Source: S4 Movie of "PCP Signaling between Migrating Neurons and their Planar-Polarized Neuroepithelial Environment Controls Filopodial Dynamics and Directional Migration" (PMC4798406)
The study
Facial branchiomotor neurons (FBMNs) arise in rhombomere 4 of the hindbrain and normally migrate posteriorly to rhombomere 6. Vangl2 is a core PCP membrane protein already known to be needed for this migration. The authors transplant cells between embryos to make chimeras, so that the genotype of the neuron and of its surroundings can be set separately, and film single neurons in living embryos.

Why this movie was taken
It is the condition in which both the donor neurons and the host are vangl2 mutant. Donor-derived FBMNs carry Tg(isl1:mTFP), a membrane-localised teal fluorescent protein, shown here in greyscale; host cells are unlabelled in this channel. Spinning-disc z-stacks (1 µm steps) were taken at about 24–30 hours post-fertilisation, every 30 s for 15 min (30 frames). The caption says neurons, plural; how many are in view is not stated. No scale bar; orientation not stated for the movie.

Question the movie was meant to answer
How do the membrane protrusions of these neurons behave over time, including how long they last and how long they grow, when Vangl2 is missing from both neuron and surroundings?

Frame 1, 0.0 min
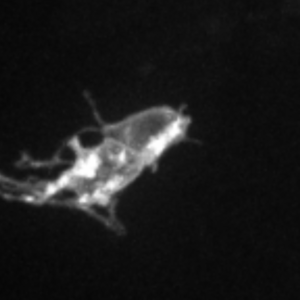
These facial branchiomotor neurons sit in a hindbrain where neither they nor their neighbours have functional Vangl2, so any probing of the surroundings happens without that part of the PCP system. Normally these neurons travel from rhombomere 4 to rhombomere 6 through planar-polarised neuroepithelium, trailing their axons and sampling neighbouring cells with actin-based protrusions. In other tissues, Vangl2 on one cell and Frizzled on the next, bridged by Celsr, pass directional information across the contact. The movie will test how protrusions extend, persist and retract when Vangl2 is missing on both sides.

The membrane mTFP outlines at least two closely apposed, elongated somata, with a membrane boundary between them and dim interiors where the nuclei probably lie. The intense internal patches are probably Golgi and other secretory membranes, or stacked membrane. Several long processes leave together at one end and are probably axons, though the embryo's axis is not given.

The neurons are already protrusive: thin filopodia project from the flank and from the end opposite the processes, a forked extension reaches out beneath the somata, and fine strands arch around unlabelled gaps, probably host cells. Protrusions point several ways, so losing Vangl2 does not abolish them, but one frame cannot show their lifetime or growth.

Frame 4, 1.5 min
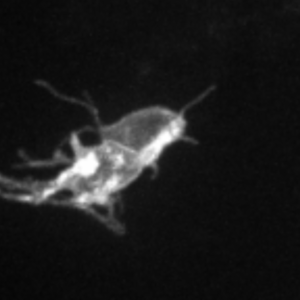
The neurons are rapidly extending filopodia in different directions, so the machinery for protrusion growth works without Vangl2 on either side. At the end opposite the presumed axons, a short stub lengthens over successive frames to about half a soma length, fastest in the first minute. On the flank, the filopodium is unbranched until 0.5 min, then sends a branch toward the axon side. By 1.5 min this branch is the longer arm, while the original tip remains as a faint spur.

Growth this fast probably reflects actin assembly at filopodial tips by formins and Ena/VASP, with membrane following. The branch could come from new actin nucleation or from filaments splaying off the existing bundle, and its bends may follow unlabelled host cells.

Other protrusions differ: the forked extension persists, while a small underside filopodium lengthens and then curls. The somata barely move, so this probing is not yet producing translocation, though 1.5 min is too short to judge migration.

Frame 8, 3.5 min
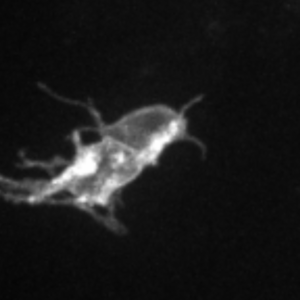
Without Vangl2 on either side, the neurons retract filopodia as well as extend them, and each filopodium follows its own schedule. At the end opposite the presumed axons, the long filopodium holds its length until about 2.5 min, then loses nearly 40% by 3.5 min. Its neighbour on the same pole more than doubles by 2.5 min, then bends sharply with no further gain. Retraction probably starts when tip actin assembly falls below retrograde flow, a balance set locally within each filopodium. The bend could be buckling, or the tip following an unlabelled host cell.

The curled underside filopodium withdraws after 2.0 min and is a nub by 3.0 min; it was already present at the start, so three minutes is the least it can have lasted. The strand arching beside the flank straightens and its far end shortens, perhaps under tension. By contrast, the flank's long branch and the forked extension persist, possibly held by adhesion. The somata still do not advance. Whether these lifetimes are abnormal needs the other chimeras.

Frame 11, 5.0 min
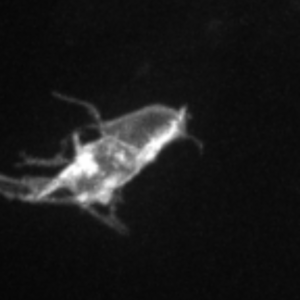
The neurons now pull back several protrusions almost together after a pause. Until 4.5 min, the long filopodium at the pole opposite the presumed axons and the flank's long branch hold their lengths. By 5.0 min the first has collapsed to a short, brighter stub, about five minutes after it was first seen growing from one, and the flank process has lost roughly a quarter of its length. The bent polar filopodium, whose tip had briefly broadened, thins and gives up about a fifth. The flank's original spur has been absorbed, and the underside nub disappears into the soma.

This timing weakens the earlier idea that each filopodium follows only its own schedule. A brief rise in actomyosin tension could draw in weakly attached filopodia together, but the soma outline gives no support for it: the upper soma's edge moves by only about 2% of its length, no more than in other half-minutes. Chance coincidence therefore remains possible. The stub's brightness probably reflects membrane gathered during retraction.

The forked extension persists, perhaps through stronger adhesion, and the somata make no net advance.

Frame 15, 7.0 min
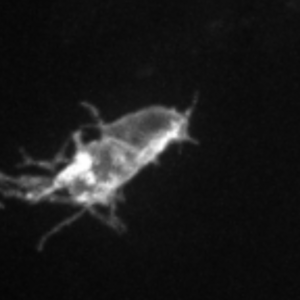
The neurons resume probing in new directions while older filopodia are still withdrawing, so growth and retraction run side by side. On the flank, the long process is below half its 4.5 min length by 5.5 min, then settles from 6.0 min as a short, curved process about a third as long. In the first half minute, a new filopodium shoots from the underside beside the base of the forked extension, heading obliquely toward the axon side. It lengthens until 6.5 min, reaching about four-fifths of the upper soma's length, then slightly shortens. This weakens the idea that a cell-wide rise in tension drove the 5.0 min retractions, favouring local control.

At the opposite pole, the collapsed stub regrows into a long, hooked filopodium by 6.5 min but loses over a third of it by 7.0 min, while its bent neighbour straightens and shortens. Regrowth near the same site suggests that actin-nucleating machinery or an adhesion remained there. Smaller probes turn over faster: a side tip on the branched axon-side process is out only at 5.5 min, and a faint filopodium appears under the pole from 6.0 min.

The forked extension still persists. Repeated extension without net soma advance shows that protrusive activity alone is not moving these neurons over this interval.

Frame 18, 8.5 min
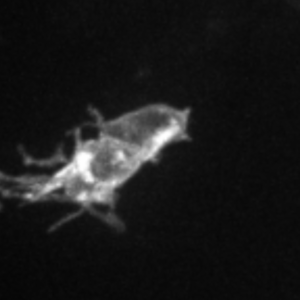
Retraction now outweighs growth in these neurons, but each protrusion withdraws at its own pace. At the pole opposite the presumed axons, the regrown filopodium loses about 40% of its length by 7.5 min and is a stub by 8.0 min. This second cycle took about three minutes, against roughly five for the first, so the site supports repeated probing without stabilising a protrusion. Its neighbour is now a short spike that shrinks slightly, and the faint filopodium under the pole is gone by 7.5 min, after little more than a minute.

The oblique underside filopodium withdraws more steadily, losing its hooked end and about a third of its length. The branched axon-side process loses one of its two end tips by 8.0 min. These different rates favour local balances of actin assembly, retrograde flow and adhesion, although shared tension could still contribute.

One nub re-forms on the underside by 7.5 min, close to where the curled filopodium was absorbed, a second hint that protrusion sites are reused. The forked extension keeps both its main arm and its bridge to the soma, so selective adhesion is plausible. The arching strand's link to the flank only dims at 8.0 min and is clear again by 8.5 min. The somata still make no clear advance.

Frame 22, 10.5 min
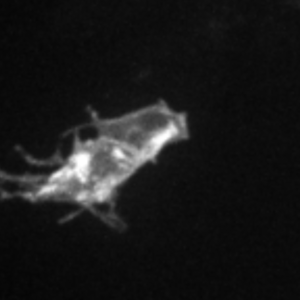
The neurons keep trimming older filopodia, and the pole opposite the presumed axons sends out no new long one. Its two remaining spikes shorten until, by 10.5 min, they are only the corners of a blunt edge. That edge does not widen or push outward as the spikes shrink, so retraction alone explains its shape, with no sign of spreading driven by branched actin. The pole is not wholly quiet, because a small new point rises on the adjacent shoulder at 10.5 min.

The oblique underside filopodium retracts gradually, losing about another third of its length after 9.0 min. It has now lasted about five minutes, shrinking for much longer than it grew, which suggests slow net loss at its tip instead of a sudden collapse. The flank process stays short.

The forked extension and its bridge to the soma remain in place while these thinner probes shrink, consistent with firmer attachment. Inside the lower soma, the bright membrane patch elongates and membrane fills the gap in the axon-side taper, suggesting internal reorganisation, but the somata do not advance.

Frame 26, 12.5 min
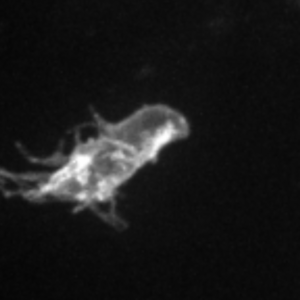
The neurons lose their last spikes at the pole opposite the presumed axons, leaving a smooth, rounded end. The shoulder point is gone by 11.0 min, so it lasted under a minute, and the corner spikes shrink until the edge is convex at 12.5 min. The middle of the edge moves outward by only a few percent of the soma's length, so the pole rounds off mainly because its corners withdraw.

The upper soma's flank sinks at the base of the flank process by 12.0 min, and by 12.5 min it has turned inward beside it, the first indentation of this outline. The oblique underside filopodium, nearly constant in length since 10.5 min, loses about 40% in the last half minute, roughly seven minutes after it appeared. Shape change and retraction therefore coincide, so a pulse of cortical actomyosin tension is plausible, though an unlabelled host cell pressing on the flank or a shift in focus could also contribute.

The flank process stays anchored as its base is drawn into a taper, and the forked extension persists, perhaps through adhesion to host cells. The pole has not clearly advanced, so this reshaping is not yet translocation.

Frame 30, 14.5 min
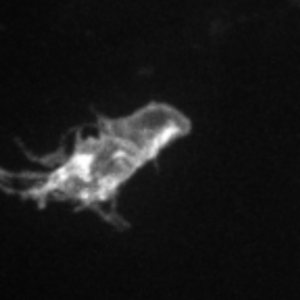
The neurons resume probing after the 12.5 min retractions, again without moving their somata. By 13.0 min a new filopodium has shot from the underside of the axon-side taper. It then shortens and thickens into a bright-tipped stub by 14.5 min, probably as actin assembly loses to retrograde flow and membrane gathers. In the last half minute a fine filopodium grows from the nub beneath the upper soma. That nub has sat there since about 7.5 min, near where the curled filopodium was absorbed, so nubs can apparently serve as sites for regrowth after minutes of quiet.

The upper soma's flank only partly recovers. Its edge fills out again at the base of the flank process by 13.0 min, where membrane also brightens, but the indentation beside it stays to the end. A lasting dip does not fit a brief contraction that simply relaxed; sustained cortical tension, or a host cell pressing there, could hold it.

The oblique underside filopodium survives as a short remnant about nine minutes after appearing, and the forked extension lasts the whole movie, probably adhered. Without Vangl2 on either side, lifetimes thus span minutes to beyond the recording; whether that is abnormal needs the other chimeras.

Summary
Migrating neurons probe their surroundings by balancing actin assembly at filopodial tips against retrograde flow, while adhesion probably decides which protrusions last. With Vangl2 missing from neurons and surroundings, the two or more apposed neurons kept probing in several directions for 14.5 min without clear soma advance. From 0 to 1.5 min, filopodia grew at the pole opposite the presumed axons, and the flank filopodium branched. The branch stayed long until 4.5 min, then shrank as the main polar filopodium collapsed at 5.0 min. By 6.5 min the polar filopodium had regrown and a new oblique one had extended from the underside. Retraction then dominated: the pole was blunt at 10.5 min and smooth by 12.5 min, when the flank turned inward and stayed indented beside the flank process. Small filopodia appeared on the underside from 13.0 min. The forked extension and the main axon-side strands persisted throughout, probably adhered. Actin, myosin and adhesions were not labelled, so these mechanisms are inferred.

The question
The movie answers this partly. Without Vangl2 on either side, filopodia still grow, branch, retract and regrow. Polar filopodium cycles lasted about five minutes (0 to 5.0 min, already a stub at the start) and three (5.0 to 8.0 min), peaking near half the upper soma's length each time. The oblique filopodium appeared at 5.5 min, peaked at 6.5 min at about four-fifths of that length, and survived as a remnant at 14.5 min. The flank branch, with its stem, reached almost a full upper-soma length (1.5 to 4.5 min). The briefest probes lasted about a minute or less. The forked extension was present in every frame, so its lifetime is only a minimum. Without a scale bar the movie gives no absolute lengths. In the study's wild-type movie one neuron also turns over thin filopodia within minutes and shifts its soma by only about a fifth of its length, so turnover and a lack of advance over 15 min do not by themselves show a defect. Whether lengths and lifetimes are changed needs many neurons per condition.

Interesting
1. Protrusion sites were reused: the polar filopodium regrew near its collapsed stub (5.0 to 6.5 min), and a nub that re-formed near the absorbed curled filopodium sent out a new one at 14.5 min. Retained nucleation machinery or an adhesion may explain this. Confidence is moderate for reuse of the sites and low for the cause. Image membrane with labelled actin and Ena/VASP or formins, and test whether regrowth sites cluster more than chance.

2. Several protrusions retracted in the same half minute at 5.0 min, without a distinct soma shape change; at 12.5 min the oblique filopodium shortened as the flank indented, and the indentation lasted. Cortical actomyosin tension may pull in weakly attached filopodia. Confidence is low, as two events could be coincidence and host cells could indent the flank. Film myosin II and membrane together at shorter intervals, then inhibit myosin in donor neurons alone.

3. The forked extension and its bridge to the soma persisted while nearby filopodia turned over, suggesting selective adhesion to host cells or another neuronal process. Confidence is high for persistence and low for adhesion. Label host membranes and N-cadherin, then cut the extension by laser and look for recoil.

